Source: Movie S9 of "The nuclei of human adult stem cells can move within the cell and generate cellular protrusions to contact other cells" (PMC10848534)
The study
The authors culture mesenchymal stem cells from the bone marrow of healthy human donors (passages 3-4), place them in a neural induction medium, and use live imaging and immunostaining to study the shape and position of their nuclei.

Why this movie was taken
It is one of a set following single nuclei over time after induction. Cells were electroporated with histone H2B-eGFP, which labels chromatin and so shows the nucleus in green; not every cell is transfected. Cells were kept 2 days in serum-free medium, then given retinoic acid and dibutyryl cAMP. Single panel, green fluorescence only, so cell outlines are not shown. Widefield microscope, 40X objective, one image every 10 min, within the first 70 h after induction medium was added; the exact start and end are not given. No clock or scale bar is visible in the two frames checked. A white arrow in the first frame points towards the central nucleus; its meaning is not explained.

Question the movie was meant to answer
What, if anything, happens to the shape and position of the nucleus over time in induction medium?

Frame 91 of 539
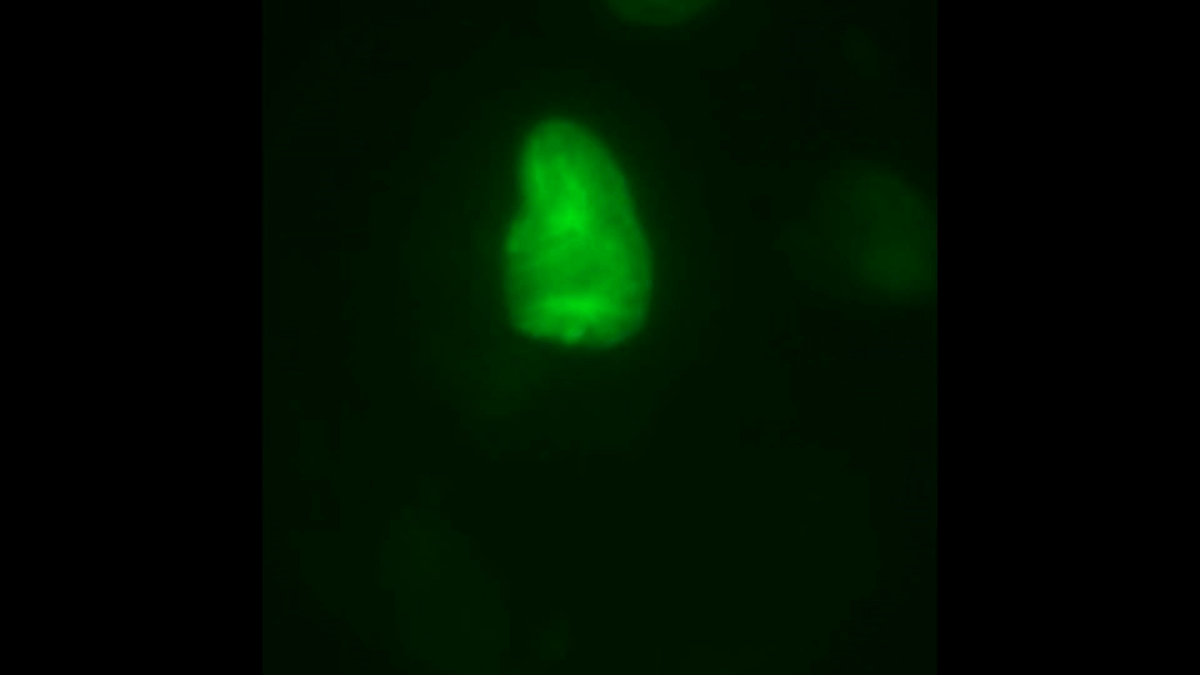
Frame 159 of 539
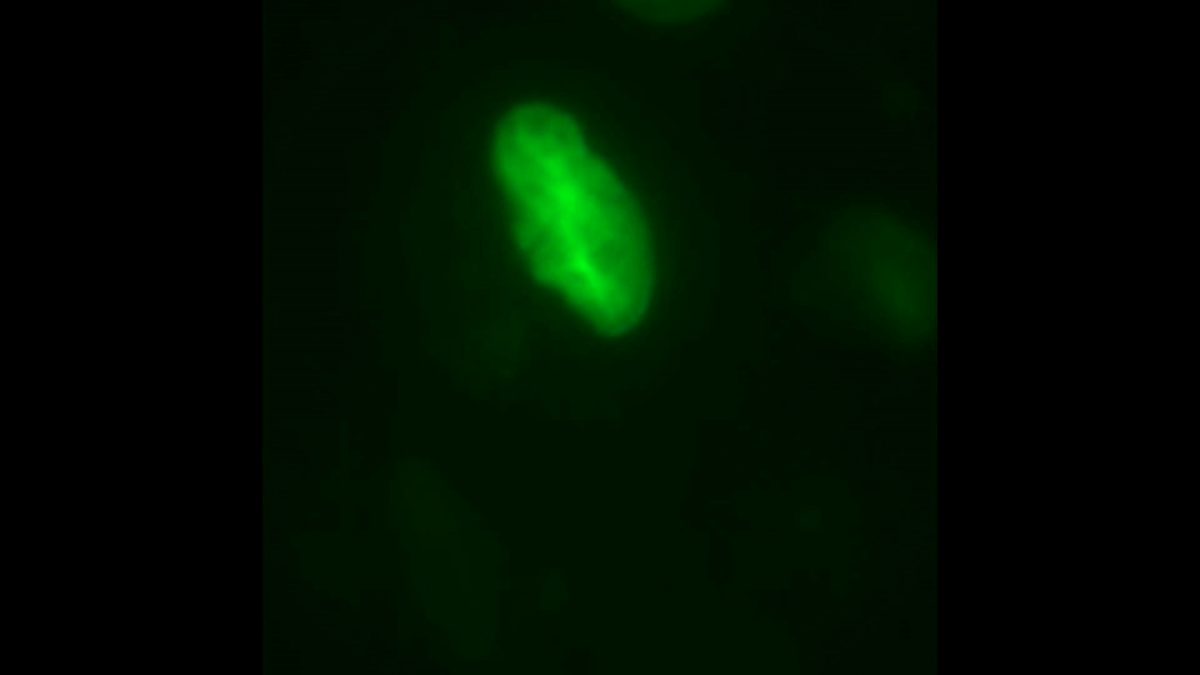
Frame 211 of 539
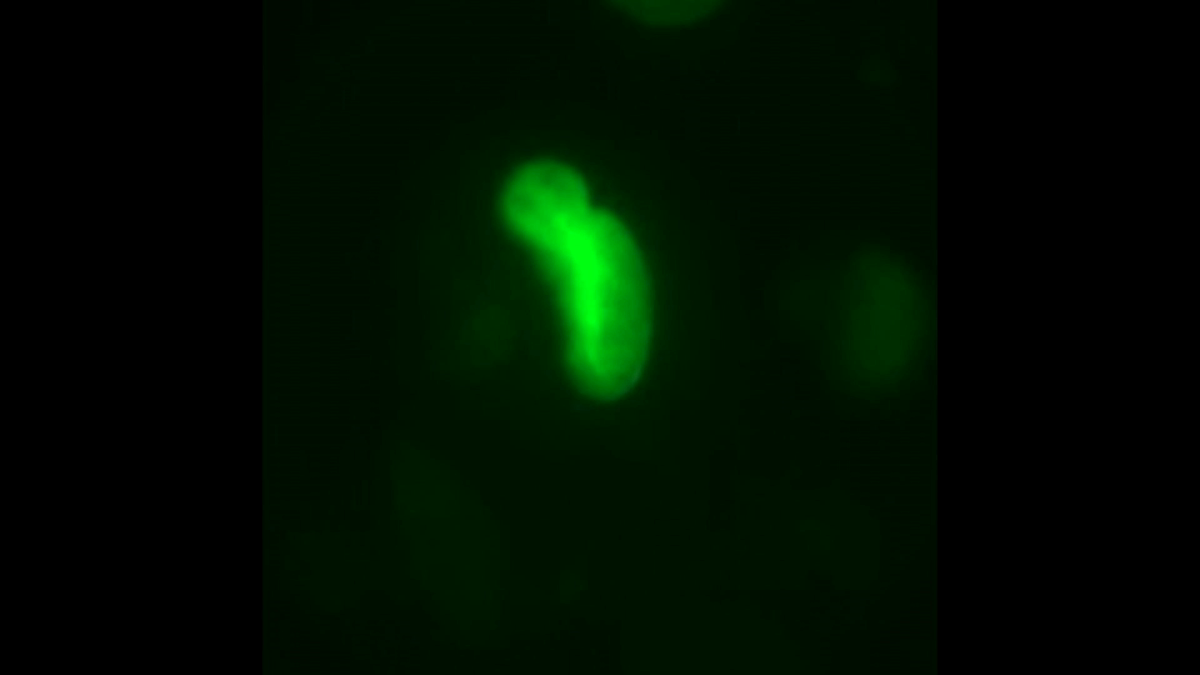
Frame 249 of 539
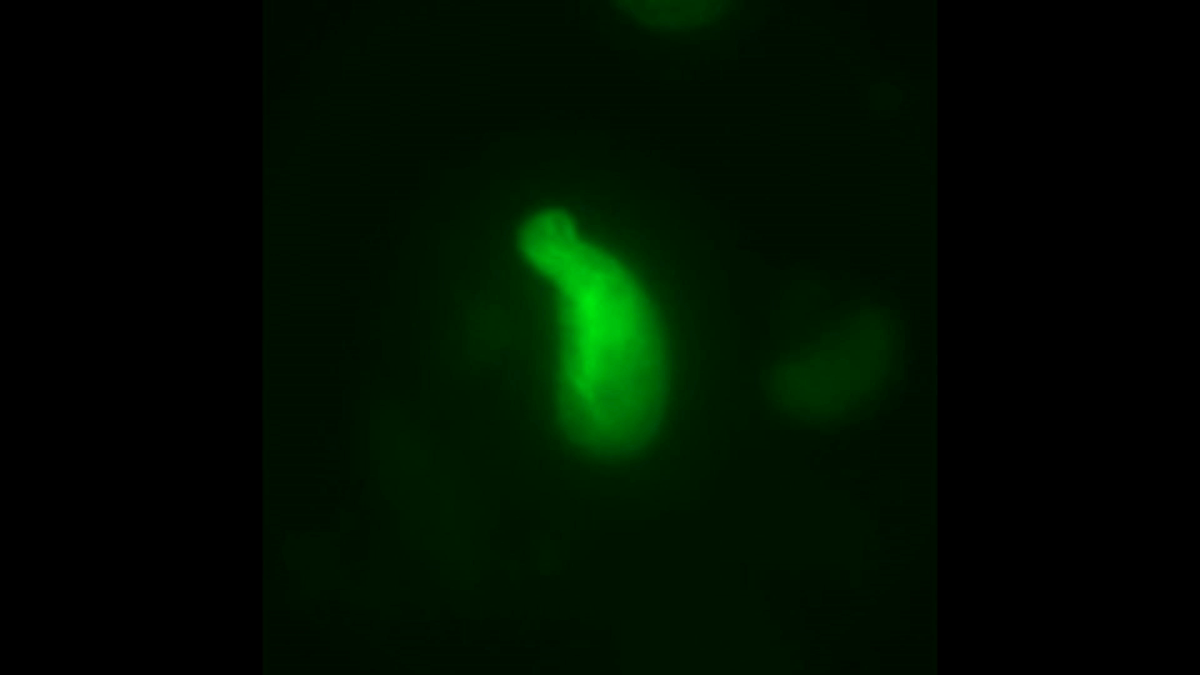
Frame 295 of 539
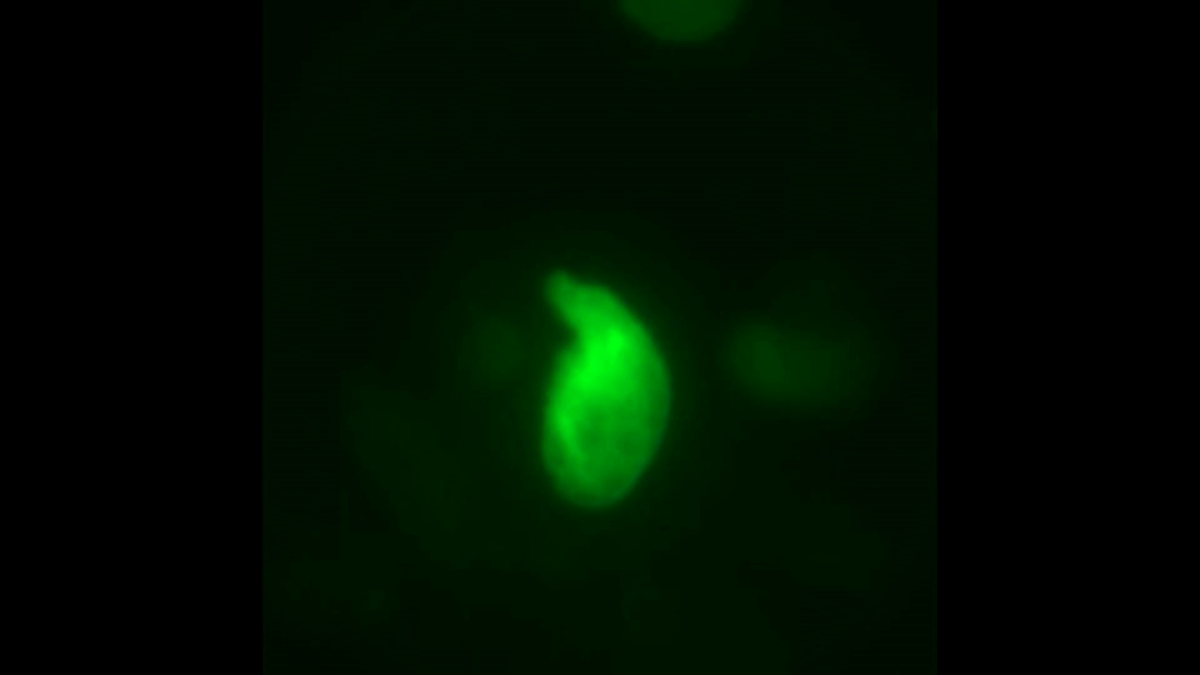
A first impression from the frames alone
Two nuclei appear to circle a nearly stationary faint centre in the same rotational sense. Seen: the faint body becomes visible as the central nucleus retracts, then stays roughly in place. The nucleus passes from one side of it (91-159), alongside it (211-295), to the far side (437-533), keeping its concave flank turned toward it from about 211. The dim neighbour, curved around its own faint body, goes from one side (122-211) through an adjacent side (249-295) to the opposite side (305-335), and later caps it from near its first position (472-533). Both paths run in the same sense as displayed. Established: centrosome-centred microtubules and dynein can move and indent nuclei, and some actin systems are chiral. Inference: a cytoplasmic or centrosomal hub may organise orbiting, and a shared handedness would be more surprising than the movement itself. With two nuclei, agreement by chance is 50%, and companion movies already show circling, so only the shared sense and fixed hub would be new.

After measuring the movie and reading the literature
Nuclei circle their own cell bodies, either way
In rounded, chemically induced human bone marrow stem cells the nucleus slides around the edge of what is probably its own cell body, and 2 of the 4 nuclei whose direction was scored turned back, so there is no strict shared handedness.

Two things could not be tested: what the faint bodies are, since this movie has no outline, centrosome or microtubule channel, and what drives the motion, since nothing was perturbed. Strict shared handedness could be tested, and it failed.

When human marrow stem cells are put in neural induction medium they round up and the nucleus moves to one side. The first reader saw two nuclei that seemed to circle faint centres in the same sense. The faint bodies are real: stretched contrast shows a weak patch in the notch of the central nucleus and a dim halo beside the neighbour. The central nucleus moves clockwise by about 105 degrees between frames 171 and 336 and then stops, while its patch stays within about 50 pixels. The neighbour moves clockwise by about 200 degrees between frames 224 and 350, then returns counterclockwise to the bottom at frames 441-478. The shared sense therefore covers only the middle of the movie. The neighbour's angles are soft around frames 388-464, where it may be tilting in depth.

Across the four nuclei scored (two here, one each in Movies S4 and S7), two of four reverse. S4 makes about 1.4 clockwise turns. S7 goes clockwise, then makes about two counterclockwise turns. Against my reading, the first clear move was clockwise in four of four, so a weak bias remains possible.

The bodies are probably cytoplasm. In phase contrast the nucleus caps a rounded cell body and changes sides of it, and stained cells share this layout. An uninduced cell shows green beside its nucleus, but clearly at only one of four frames, and the same test found nothing clear in S7. This part is inference; a hub is neither shown nor excluded. The one labelled uninduced nucleus did not circle in the frames viewed.

The movement is known. The source paper describes nuclei that become peripheral and then move, and Fig 4 and Fig S3 show them on all sides. The group's 2022 paper says a kidney-shaped nucleus 'began to move rapidly around the cell'. Fixed-handed nuclear rotation is known in Caco-2 cells.

What is left is small: two of four nuclei held one direction for more than a turn, in opposite senses, and two of four reversed. I found no such measurement in the passages read. Tracking many cells with an outline channel would test it.

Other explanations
1) Centrosomal or cytoplasmic hub that actively organises the circling, about 8%, untested. For: compact faint spot facing the nuclear notch. Against: nothing decisive; the middle of a rounded cell would look the same. 2) Chiral rotation, about 7% as a weak bias; strict single handedness is refuted in 2 of 4 nuclei. For: first clear move clockwise in 4 of 4; one-handed rotation is known in Caco-2. Against: reversal in S9 and about two counterclockwise turns in S7. 3) Faint body of the central nucleus is another cell, about 5%. For: a separate lower-left cell drifts close late on. Against: the two are seen apart throughout. 4) Neighbour tumbling in depth: may explain frames 388-464, where nucleus and cell centroids nearly coincide; it could add to, or mimic, part of the apparent reversal. 5) Whole-cell rotation: not tested in S9; the authors argue against it in other cells because projections stay put.

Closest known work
Nearest: PMC9712539 (opened), same group and cells: the nucleus takes a peripheral position and a kidney shape, and then 'began to move rapidly around the cell'. Same: the circling. Left as new: only direction, persistence and reversal, absent from the passages read. PMC10848534 (source, opened): same movement, no handedness found. PMC12387757 (opened): isolated Caco-2 nuclei rotate clockwise only, with cytoplasm, driven by actomyosin; it cites counterclockwise rotation in human fibroblasts and either-way, biased rotation in MDCK. Differs: spread epithelial cells, fixed handedness. PMC10942803 and PMC6527183 (not opened, listed): organelle-position chirality in myoblasts and endothelial cells.

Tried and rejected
The automatic faint-body peak locked onto other objects before about frame 80 and was discarded there. A first concavity script failed on a library name and was fixed. In S7 only 82 of 317 sampled images had a deep enough notch, with 4 steps over 90 deg between them, so the unwrapped angle was checked by eye against the montage; it shows short back-steps (-629 -> -598 at 2419-2461) and no net turning after about 2719. S4 uses the midpoint of the nuclear path as centre, not the cell outline, and gave small back-steps (e.g. -21 -> -72 at 181-209; 117 -> 116). Cytoplasmic green in S7 by green-minus-red was not found clearly, and in S1 was clear at one of four frames. No second segmentation threshold was tried for the S9 neighbour, and direction in S3 and S11 was not scored. Searches found no hub or handedness report in these cells; that is not proof of absence.

